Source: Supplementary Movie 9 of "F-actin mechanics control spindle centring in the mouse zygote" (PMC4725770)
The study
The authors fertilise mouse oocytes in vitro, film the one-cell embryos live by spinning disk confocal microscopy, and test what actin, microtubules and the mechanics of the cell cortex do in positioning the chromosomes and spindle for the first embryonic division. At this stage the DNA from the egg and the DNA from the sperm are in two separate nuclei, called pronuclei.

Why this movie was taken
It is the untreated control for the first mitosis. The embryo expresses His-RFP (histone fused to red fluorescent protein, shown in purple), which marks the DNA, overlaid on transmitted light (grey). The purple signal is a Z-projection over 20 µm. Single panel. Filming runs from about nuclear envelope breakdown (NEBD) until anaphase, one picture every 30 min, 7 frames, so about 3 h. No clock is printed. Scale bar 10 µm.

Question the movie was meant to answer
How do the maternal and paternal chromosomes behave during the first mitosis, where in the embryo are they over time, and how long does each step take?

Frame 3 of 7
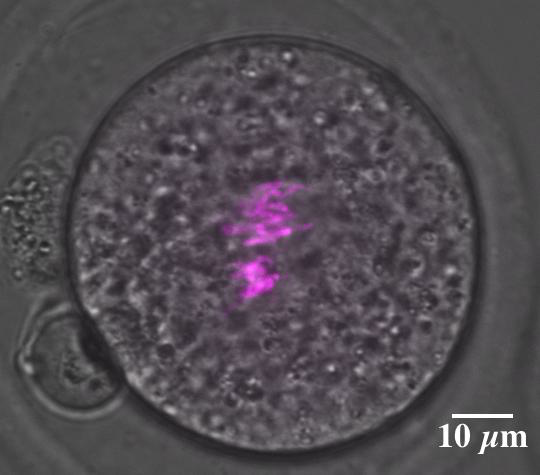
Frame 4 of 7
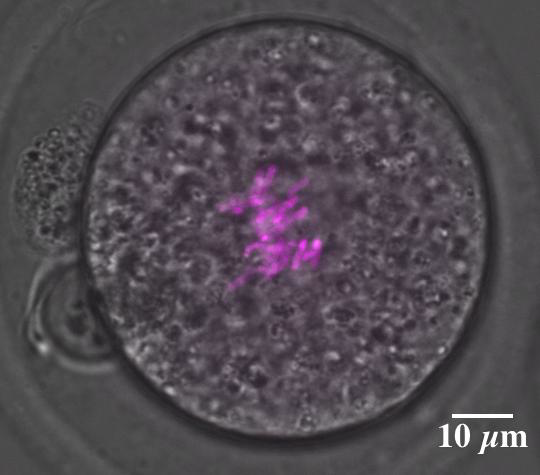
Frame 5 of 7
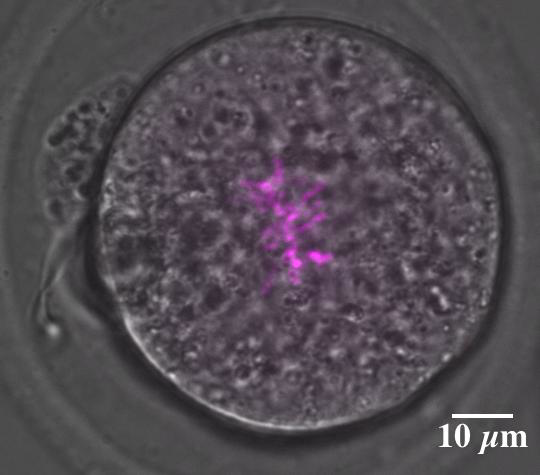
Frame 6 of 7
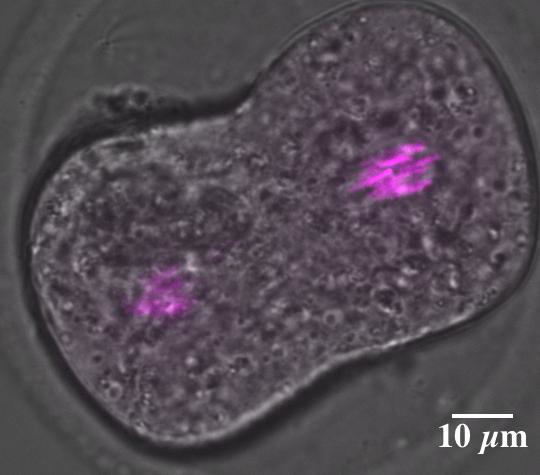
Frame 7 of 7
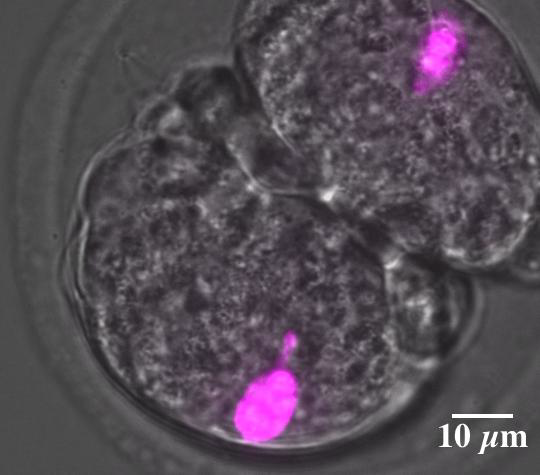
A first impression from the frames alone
Both daughter nuclei carry chromatin tails pointing toward the sister, one ending in a knob on a thin strand. Seen: in frame 7 each compact nucleus has a His-RFP projection toward its sister, and the longer one narrows to a neck and then widens to a knob about 12 µm from the nucleus centre. The notes measured a faint patch about 11 µm from the same set in frame 6, so the object may have kept its distance for 30 min. Inference: a lagging chromosome or a resolved anaphase bridge. Tails on both sisters that point at each other favour a broken or resolved bridge over a single laggard; slow-retracting long arms would also give tails. It matters because this is an untreated control, and the knob could become a micronucleus or a tethered nuclear bud. Segregation errors are known to be common in mammalian zygotes, so the tethered form is the more novel part.

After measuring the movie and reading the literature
A chromatin tail on a newborn two-cell nucleus
Just after one untreated mouse embryo divided in two, one of its two new nuclei carried a roughly 7 µm chromatin tail with a slightly swollen tip pointing at its sister; a slow chromosome arm, a late chromosome or a parted bridge could each explain it, and the movie ends before the outcome is known.

What is untested comes first: there are no frames after the tail appears, no envelope or centromere marker, and only one picture per 30 min, so neither cause nor fate can be established.

In the last frame of this control movie, 1 of 2 daughter nuclei carries a real chromatin tail. It extends about 7 µm beyond the nucleus, narrows to 1.4 µm, widens to about 2.1 µm near the tip and points within 8° of the sister. It is bright and continuous with the nucleus. The authors print it in Fig. 3a and, as the same embryo, in Fig. 8a, without comment in the passages searched.

The rest of the observation is weaker. The sister has a blunt bud, barely longer than its opposite end, where the detector finds no tail. The frame 6 patch is a few compression blocks, which could be faint chromatin but cannot be identified or followed.

Mouse chromosomes carry their centromeres at one end, so long arms trail toward the sister (established knowledge), and in frame 6 they do lie along the division axis. One of two sets in Movie 16 has comparable projections, 6.6 and 8.6 µm, facing the sister. That makes trailing arms the leading reading, at about 45%.

Several measurements speak against it. The set that should own the tail reached only 4.8 µm toward its sister in frame 6, yet its nucleus reached 12.7 µm in frame 7. It was dim in frame 6 and may have been partly out of the projection. The tail is longer than the isolated rods measured in this movie, 5.3-6.4 µm. In Movie 7, 0 of 3 validly measured sets has a long sister-facing tail, and the fourth failed segmentation; its two long residues point 57° and 120° away. Both comparison embryos are treated. The one other opened control, Movie 1, offers a single nucleus with a short lobe.

A late chromosome rejoining its nucleus (about 27%) and a resolved bridge (about 17%) therefore stay open. Collinear projections do not decide for a bridge, because trailing arms predict them too, and no resolved thread is seen in frame 6.

The nearest paper I opened, PMC6972754, already grades strayed chromosomes at the first mouse mitosis, from those that return to those that form micronuclei. Another found laggards in 1 of 37 control zygotes. What is left as new is a knobbed shape in one nucleus in one frame. I found no description of it in a few searches, with Figs 2 and 4-6 of the source unopened. Interest is low.

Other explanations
1. Late-segregating chromosome rejoining its nucleus, about 27%. For: swollen tip, thin neck, greater reach than in frame 6. Against: no resolved object between the sets in frame 6 (a 20 µm projection can miss one).
2. Resolved or broken anaphase bridge, about 17%. For: tail and opposite bud collinear within 1°; greater reach in frame 7; the frame 6 blocks lie between the sets. Against: no resolved thread in frame 6, the upper bud is blunt, and collinearity is also predicted by trailing arms. Movie 15 frame 9 shows that this reporter can reveal gross stretched chromatin; a fine bridge could still be missed.
3. Tethered nuclear bud or future micronucleus, about 7%. Neither supported nor excluded: last frame, no envelope marker.
4. Display artefact or overlapping unrelated DNA, about 4%. Against: strong signal, continuity, same shape in the printed figure.

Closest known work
Nearest opened: PMC6972754 (passages), H2B-mCherry imaging of mouse IVF embryos, ranks errors from mild (strays a few µm and returns) to severe (micronucleus), including first mitosis. Same: strayed chromatin at the first division. Differs: outcome followed; no knobbed tether in the passages read. What is left as new is only this shape, in one frame.
PMC8722392 (opened, passages): laggards in 1 of 37 control and 20 of 20 Smc3-deleted mouse zygotes. It lowers the prior for a laggard here.
PMC9643329 (opened, passages): human first mitosis, 7 of 27 bipolar divisions with laggards; cites about 2% missegregation in mouse.
PMC5161750 (opened, passages): anaphase bridges in 7 of 8 Scc1-deleted zygotes expressing Scc1 15KR, none with wild-type Scc1.
PMC5569077 (opened, passages): fly neuroblasts, trailing chromatids delay nuclear envelope reassembly; different organism.
PMC10965688 (opened, passages): inefficient spindle checkpoint in mouse zygotes and two-cell embryos; background.
PMC3206950, PMC2851613 (not opened, abstracts): micronuclei on thin chromatin stalks, and nuclear buds from bridges, in cultured cells.

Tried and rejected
Linking the frame 6 patch to the knob: not supported, only compression blocks. Treating both sister tails as equal: rejected by the detector and by the extents. Counting chromosomes from signal share: rejected, display near maximum and partial projection. Counting Figs 3a and 8a as two embryos: rejected. Movie 15 as a repeat: rejected. Movie 7's fourth set: segmentation failed (the 'tail' took 51% of signal), so its 3° angle is discarded. My first draft put trailing arms at 60% and counted three of four Movie 7 sets as sister-facing; after discarding that set and adding the 4.8 to 12.7 µm change I lowered it to 45%.

